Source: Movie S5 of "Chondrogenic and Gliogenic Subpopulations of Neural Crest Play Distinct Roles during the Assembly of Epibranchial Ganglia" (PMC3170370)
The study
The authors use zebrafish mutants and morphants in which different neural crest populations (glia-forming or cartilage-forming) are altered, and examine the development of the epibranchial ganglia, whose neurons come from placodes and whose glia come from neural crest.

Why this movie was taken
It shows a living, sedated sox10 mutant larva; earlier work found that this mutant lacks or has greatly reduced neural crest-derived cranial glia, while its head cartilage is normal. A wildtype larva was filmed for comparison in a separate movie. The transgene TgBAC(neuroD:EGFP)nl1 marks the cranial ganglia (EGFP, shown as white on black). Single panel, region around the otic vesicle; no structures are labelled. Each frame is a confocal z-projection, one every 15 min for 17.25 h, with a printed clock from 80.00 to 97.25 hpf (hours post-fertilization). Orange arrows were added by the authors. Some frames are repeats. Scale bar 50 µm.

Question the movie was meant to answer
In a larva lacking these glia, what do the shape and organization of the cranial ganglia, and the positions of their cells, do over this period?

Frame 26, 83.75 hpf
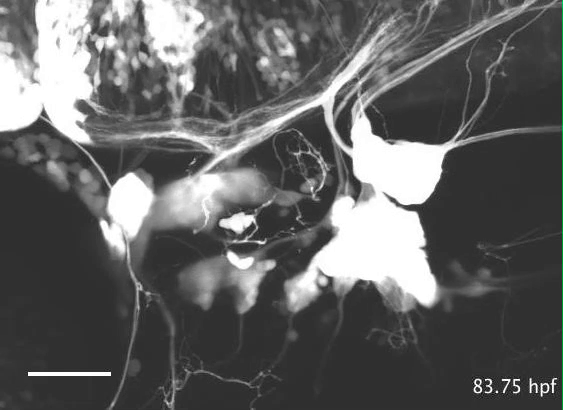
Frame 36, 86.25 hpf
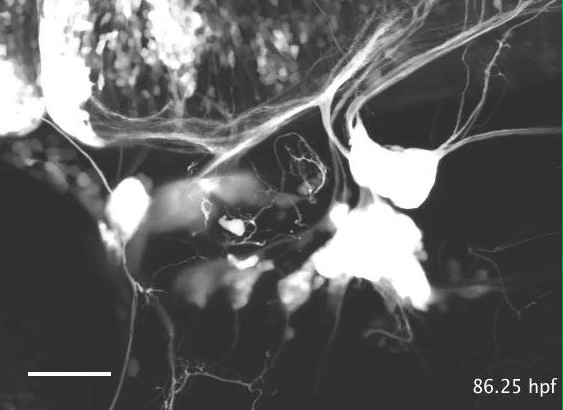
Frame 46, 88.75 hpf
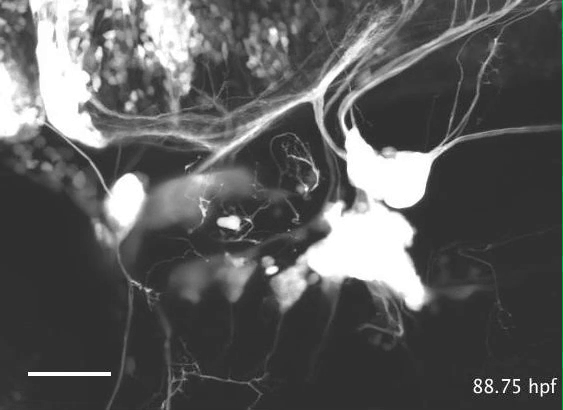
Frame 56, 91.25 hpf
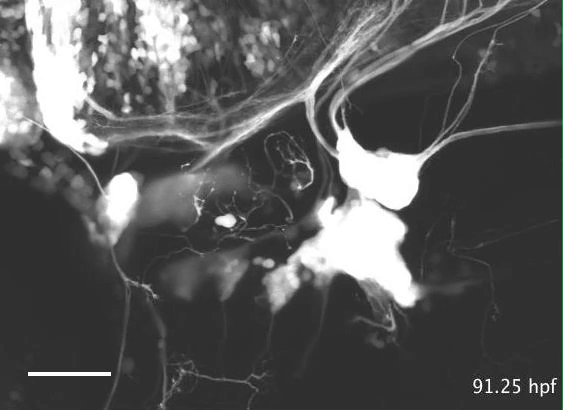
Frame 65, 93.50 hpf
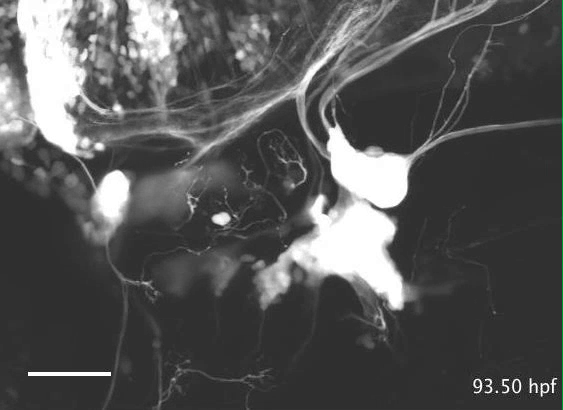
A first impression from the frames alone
A pale cell-like knob leaves its ganglion just after a bright bead from the neighbouring crescent reaches it. Seen: the knob stays attached for about 8 h and lengthens slowly. A bright bead appears at its junction with the bright crescent at 88.00 hpf. By 88.50-88.75 the knob is round and free, with a bright body beside it. Established: crest-derived satellite glia normally enclose these neurons, and rounding is common both to detaching and to dying cells. Inference: slow stretching followed by abrupt release after contact suggests a trigger and not passive loosening. The trigger could be a phagocyte pulling a cell off, a dying neighbour releasing it, or a last adhesion failing where glia are absent. The site was arrowed, so the authors probably knew of the displacement; the bead-first order may be new.

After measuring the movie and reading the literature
A bright cell sheds a piece beside a knob
In one event in one fish larva lacking nerve-supporting glia, a very bright cell cap on a head ganglion suddenly lost over 40% of its signal as a bright piece appeared beside it, and that piece and a pale neighbouring knob came off together within about 45 minutes; whether the cell was dying was not tested.

The cause of this event is untested: there is no death or phagocyte marker, no depth information, and only one sox10 mutant. What follows rests on one event.

In this larva, which lacks the glia that normally wrap cranial sensory neurons, the first reader saw a pale knob leave a ganglion just after a bright bead touched it, and suggested that contact triggered release. The detachment is real and the bead appears first, by one or two 15-minute frames. But the bead is probably not an outside visitor.

A saturated crescent-shaped cell, or small group, caps the probable glossopharyngeal ganglion. Between 88.00 and 88.25 hpf it loses 8776 units of signal while the space beside it gains 6541, about 75% of the loss. In 23 earlier steps the largest loss was 3024 and the largest gain 1742. An earlier, closer match in a check came from unequal thresholds and is withdrawn. By 88.75 hpf the new body and the knob are free. By 89.0 hpf there are three bodies and a speck; by 89.5 hpf the brightest is gone; two dim ones stay in the gap to the end. The crescent's remnant fades in steps.

The knob did not stretch for eight hours. It lengthened until about 84 hpf and stalled, and its neck thinned before any bead appeared. It was already loosening, so the order does not show a trigger.

The best reading, at about even odds, is that the bright cell broke up, probably dying, and its piece and the loosened neighbour left together. The second arrowed cell lost its processes, rounded and shrank, but without clear fragmentation. Neither of two wildtype bright bodies lost signal abruptly, though they may be different cells. Several things speak against it: the signal match is incomplete, the same ganglion was fading generally, two bodies lasted eight hours, and the wildtype film also has a tailed round body hanging off a ganglion. A living bright cell leaving with a neighbour, as the authors believed, remains a serious rival. Laser damage or an unseen phagocyte is possible.

The paper reports the outline: cells dissociate at the arrows, described as dispersal and moving clusters. It tested death only at 30 hpf, and its figures do not show this event. In another mutant, glia-free ganglia contain damaged neurons and clear debris poorly, and dying zebrafish neurons are known to fragment. This is a modest case of a known kind. It cautions that one arrowed dispersal may be break-up. Death and macrophage reporters, with z-stacks every 1-2 min in several mutants and siblings, would decide.

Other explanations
(a) Living cells leave as a small cluster, one of them a bright cell that had been part of the crescent: the authors' reading (about 0.28). For: two bodies move together and persist to the end; one whole bright cell leaving a pair would also give the sudden loss; a tailed body also hangs off a wildtype ganglion. Against: more than two pieces, abrupt loss of the brightest, little travel after about 89.5 hpf.
(b) An unlabelled phagocyte bites or pulls off the cells (about 0.12, and may accompany death). For: sudden 9 um shift and sudden loss. Against: no phagocyte visible; no marker.
(c) The first reader's trigger, contact with a separate bead releasing the knob (about 0.05). Against: signal leaves the crescent as the body appears, and the neck thins earlier.
(d) Depth overlap, movement or focus (about 0.05). Against: outlier size, and the small vagal ganglion is unchanged. Overlap may still fake the bead-knob contact.
Laser damage could be the cause within the main explanation.

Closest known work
Nearest: PMC3170370 (source, opened): same larva and arrowed site; reports dissociating cells. Left as new: the sudden signal loss, the several pieces, the neck thinning first, and the possible death reading.
PMC4109997 (opened in part): drug-killed zebrafish V/VII/IX/X sensory neurons; debris clearance and macrophage recruitment reduced in foxd3 mutants lacking peripheral glia; 32.8% damaged or abnormal ganglion somas in untreated mutants (n = 2). Same ganglia and similar age; differs in induced death and mutant, and no spontaneous shedding was found in the passages read.
PMC4553390 (opened in part): laser-killed zebrafish spinal neurons shrink, bleb, fragment and are engulfed, on average in 27 min. Similar look; CNS and induced.
PMC6987110 (abstract opening only, not opened): mouse satellite glia clear apoptotic neurons.

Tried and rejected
Repeated frames, drift, box-edge position (five split lines give the same step) and general bleaching (smooth elsewhere) as the cause. Knob stretching for 8 h. My own near-perfect gain/loss match, withdrawn because the two thresholds differed. A third wildtype track jumped between structures and was discarded. Detector hits at frame 17 (S5) and 6 (S4) treated as larval shifts. The upper cell's 63% drop at frame 75 falls on a distorted frame, so only its long-term shrinkage is used.

